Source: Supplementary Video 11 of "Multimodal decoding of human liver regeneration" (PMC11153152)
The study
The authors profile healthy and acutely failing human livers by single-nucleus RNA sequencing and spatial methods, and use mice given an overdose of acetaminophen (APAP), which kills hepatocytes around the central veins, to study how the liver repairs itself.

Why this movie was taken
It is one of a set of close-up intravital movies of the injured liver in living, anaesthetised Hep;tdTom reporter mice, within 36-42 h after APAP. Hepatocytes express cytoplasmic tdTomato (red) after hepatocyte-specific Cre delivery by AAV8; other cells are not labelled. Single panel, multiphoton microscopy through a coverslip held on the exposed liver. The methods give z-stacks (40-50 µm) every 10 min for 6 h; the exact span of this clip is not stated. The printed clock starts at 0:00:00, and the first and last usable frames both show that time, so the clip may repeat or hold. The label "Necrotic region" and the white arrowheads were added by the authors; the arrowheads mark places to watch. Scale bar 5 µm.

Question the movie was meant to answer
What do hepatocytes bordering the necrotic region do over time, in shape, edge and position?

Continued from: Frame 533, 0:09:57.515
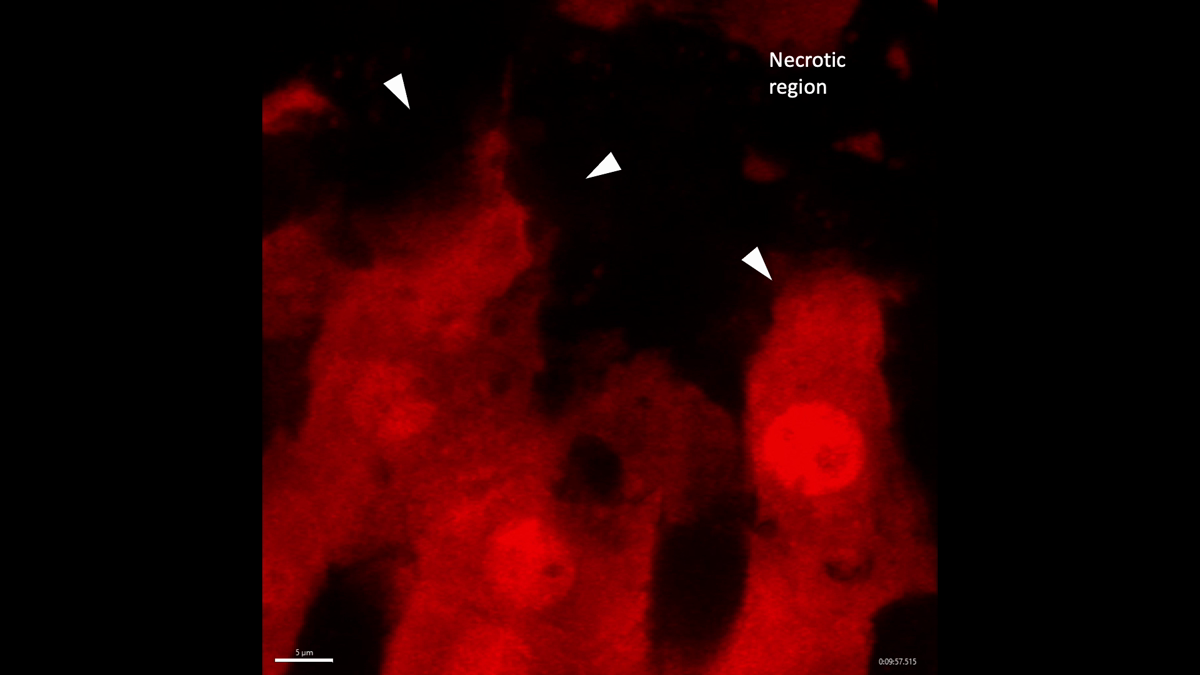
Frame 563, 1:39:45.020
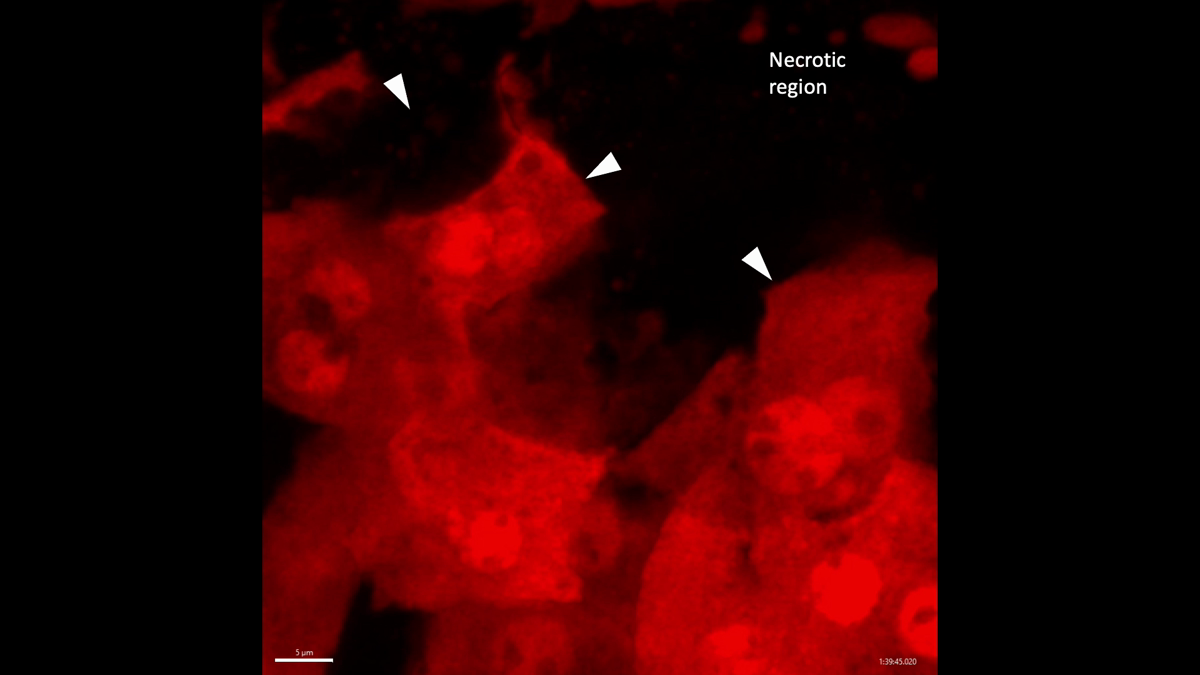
The border hepatocytes make no new advance; this is the early reshaping replayed. The region between the blunt-fronted cell and the second-row hepatocyte does add something. The dim cell there has a rounded margin until about 0:50 and looks ragged by 1:00. By 1:20 a wedge of hepatocyte cytoplasm with a straight edge runs about 12 µm from the blunt cell's flank toward the second-row cell's pointed corner. From 1:20 to 1:40 this wedge brightens and its edge sharpens while tdTomato in the second-row cell dims, so bleaching cannot explain it. More cytoplasm is entering the slice, either because the wedge thickens between two attachments or because focus drifts deeper into it.

Just behind the tapered hepatocyte's tip, an unlabelled round body, about 2 µm across, persists from 1:20 to 1:40. It is probably a vacuole or lipid droplet, and its persistence suggests the tip is thick cytoplasm rather than a thin lamella.

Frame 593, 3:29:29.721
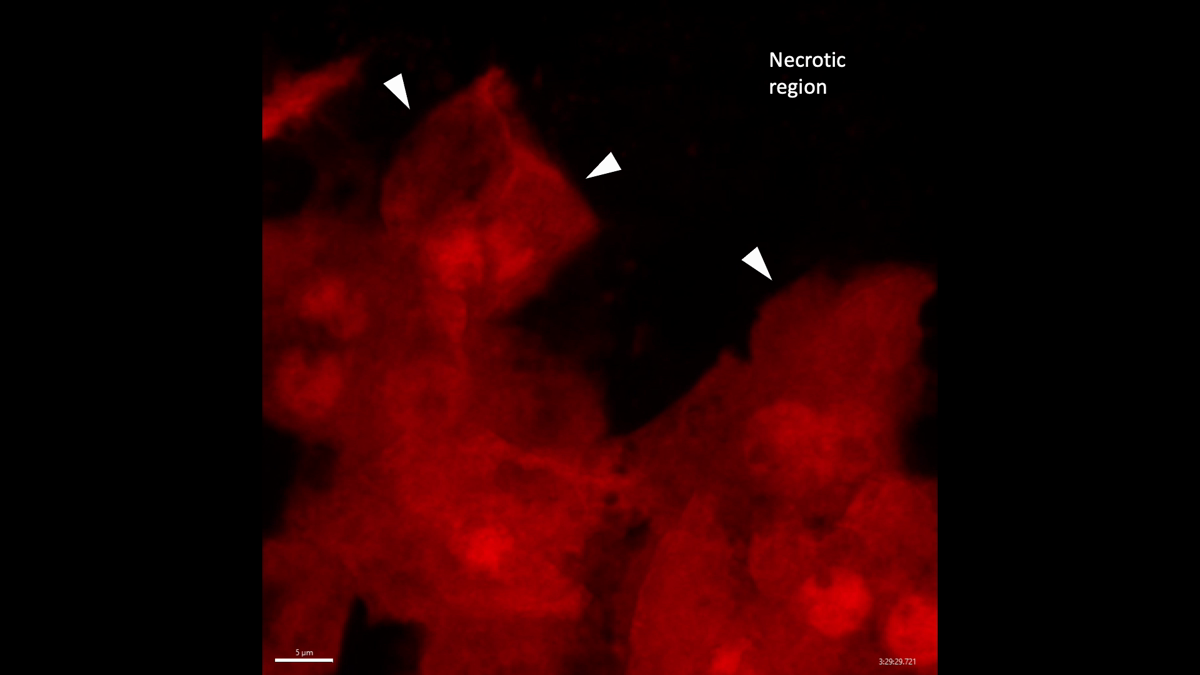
The border hepatocytes make no new advance here; this is the same flank spreading replayed. It does bear on the wedge of cytoplasm between the two fronts. Its upper corner, against the blunt-fronted cell, stays nearly fixed, while its lower end meets the second-row cell's frayed corner by 2:10. The shared edge is straight at about 1:50 and then becomes concave little by little, its middle sinking about 0.4 µm by 2:10 and 0.8 µm by 3:30. Joining early and curving gradually fits a border pulled tight between connected hepatocytes, probably by contractile actin, though the change is small and a slow depth shift could reveal the same outline.

The unlabelled body near the tapered hepatocyte's tip is no longer distinct by 2:10, and a smaller dark spot about 5 µm nearer its nuclei shows at 2:20–2:40, then fades. It could be a vacuole or lipid droplet moved by flowing cytoplasm, or a different one entering the slice. My inference that the tip is thick therefore applies only until 1:40.

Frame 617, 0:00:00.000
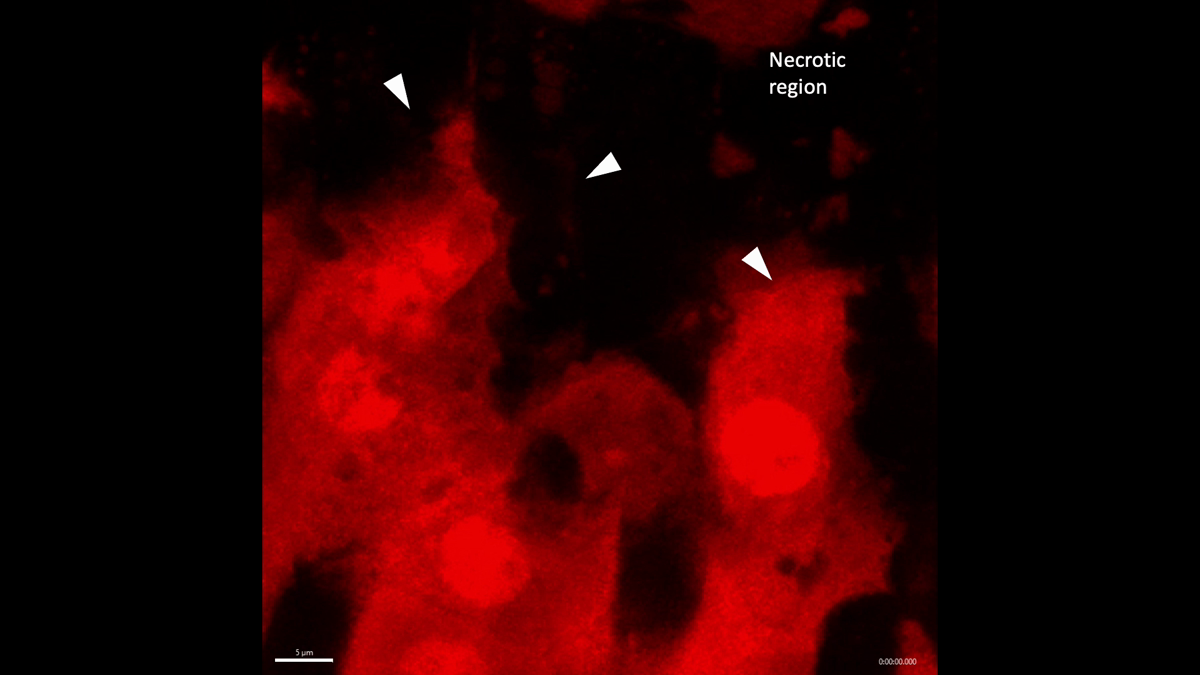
The tapered hepatocyte adds a last 1 µm to its lobe by about 4:00 and then holds it, with its paired nuclei in place, to 4:40; the blunt-fronted cell only smooths its dome, so this pass adds no new advance. It does weaken my tension reading of the hepatocyte border between the two fronts: the smooth concave edge at 3:30 is already nearly straight at 3:40 and stays so to 4:40, while ragged cytoplasm returns nearby at the same step. A shift in depth explains that better than a border progressively pulled tight.

The clock then restarts at 0:00, and the narrow shapes are replay, not retraction. Start to end, the tapered cell's angular corner lies about 7 µm farther out, but the tissue as a whole is displaced about 5 µm the same way, so the new lobe beside it is the real gain. The blunt front widens but gains almost no ground. Border hepatocytes therefore appear to spread locally and hold, probably through adhesion and actin, while staying close to neighbours. Whole-cell migration is not shown.

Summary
Acetaminophen kills the hepatocytes nearest the central vein, so the survivors must cover or replace the lost tissue. In this movie survivors at the border keep tdTomato and stay beside neighbours while their edges spread locally. The clip replays one sequence of about 4 h 40 min over and over, so the repeats are not independent evidence.

Until about 1:30 the tapered hepatocyte appears to advance and the blunt-fronted one widens, from about 9 to 14 µm. The whole tissue slides about 5 µm over the first 50 minutes, more than 3 µm of it in the first ten, while the view moves gradually to another depth. The tapered cell's front corner moves about 6 µm in the same time, so almost none of that is its own migration. Some of the blunt cell's widening is probably real, since its nucleus stays in view through most of it.

Between about 1:50 and 2:00 the tapered cell fills the bay beside its thin spike with a sheet about 4 µm deep. The edge then creeps outward at about 2 µm per hour, stops by about 4:00 and holds to 4:40. This fits fast actin-driven protrusion followed by slow spreading between adhesions, perhaps limited by ties to neighbours; neither actin nor adhesions are labelled.

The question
The movie answers partly. Shape: the tapered hepatocyte changes from a concave flank to a rounded lobe, best seen by comparing 1:39:45 with 3:29:29 while its nuclei stay visible. Edge: its front is angular from the start and clearest by 1:39:45, whereas the blunt front broadens and smooths, then stops changing width by about 1:10. Position: the lobe extends about 7 µm beyond the old margin by 3:30 and 8 µm by 4:00, while the tissue drifts 1–2 µm the other way, though depth change may inflate the first step. The angular corner and the blunt front gain almost no ground once tissue movement is taken away. Border hepatocytes therefore reshape and spread unevenly, but whole-cell migration and wound closure are not shown. Frames 0:00:00 and 0:09:57 are poor baselines because the tissue shifts between them and the depth changes later.

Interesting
1. The tapered hepatocyte's spike precedes the lobe, which fills in beside it within ten minutes and then grows more than ten times more slowly, while the spike becomes a bright ridge. The spike may be an anchor for a spreading sheet. Confidence is moderate for the sequence, low for the mechanism; a stabilised bleb is not excluded. LifeAct imaging through the full z-stack, at intervals of a minute or less, with Arp2/3 or integrin inhibition, would test it.

2. Border hepatocytes seem to spread while joined to neighbours, and small dark spaces appear along a second-row contact by 3:30, then fade. Junctions or bile canaliculi may be remodelling to keep the plate together. Confidence is low because of focus changes. Labelled E-cadherin or ZO-1 with a fluorescent bile-acid tracer would tell.

3. Large tdTomato-bearing fragments in the necrotic gap, present at 1:39:45, are gone from this plane by about 2:20. Phagocytes could be clearing the path. Confidence is low: the last fragments lie at the edge of the field and could have moved out of view, and depth and bleaching also fit. Labelling macrophages and neutrophils, then depleting each, would test whether clearance permits spreading.

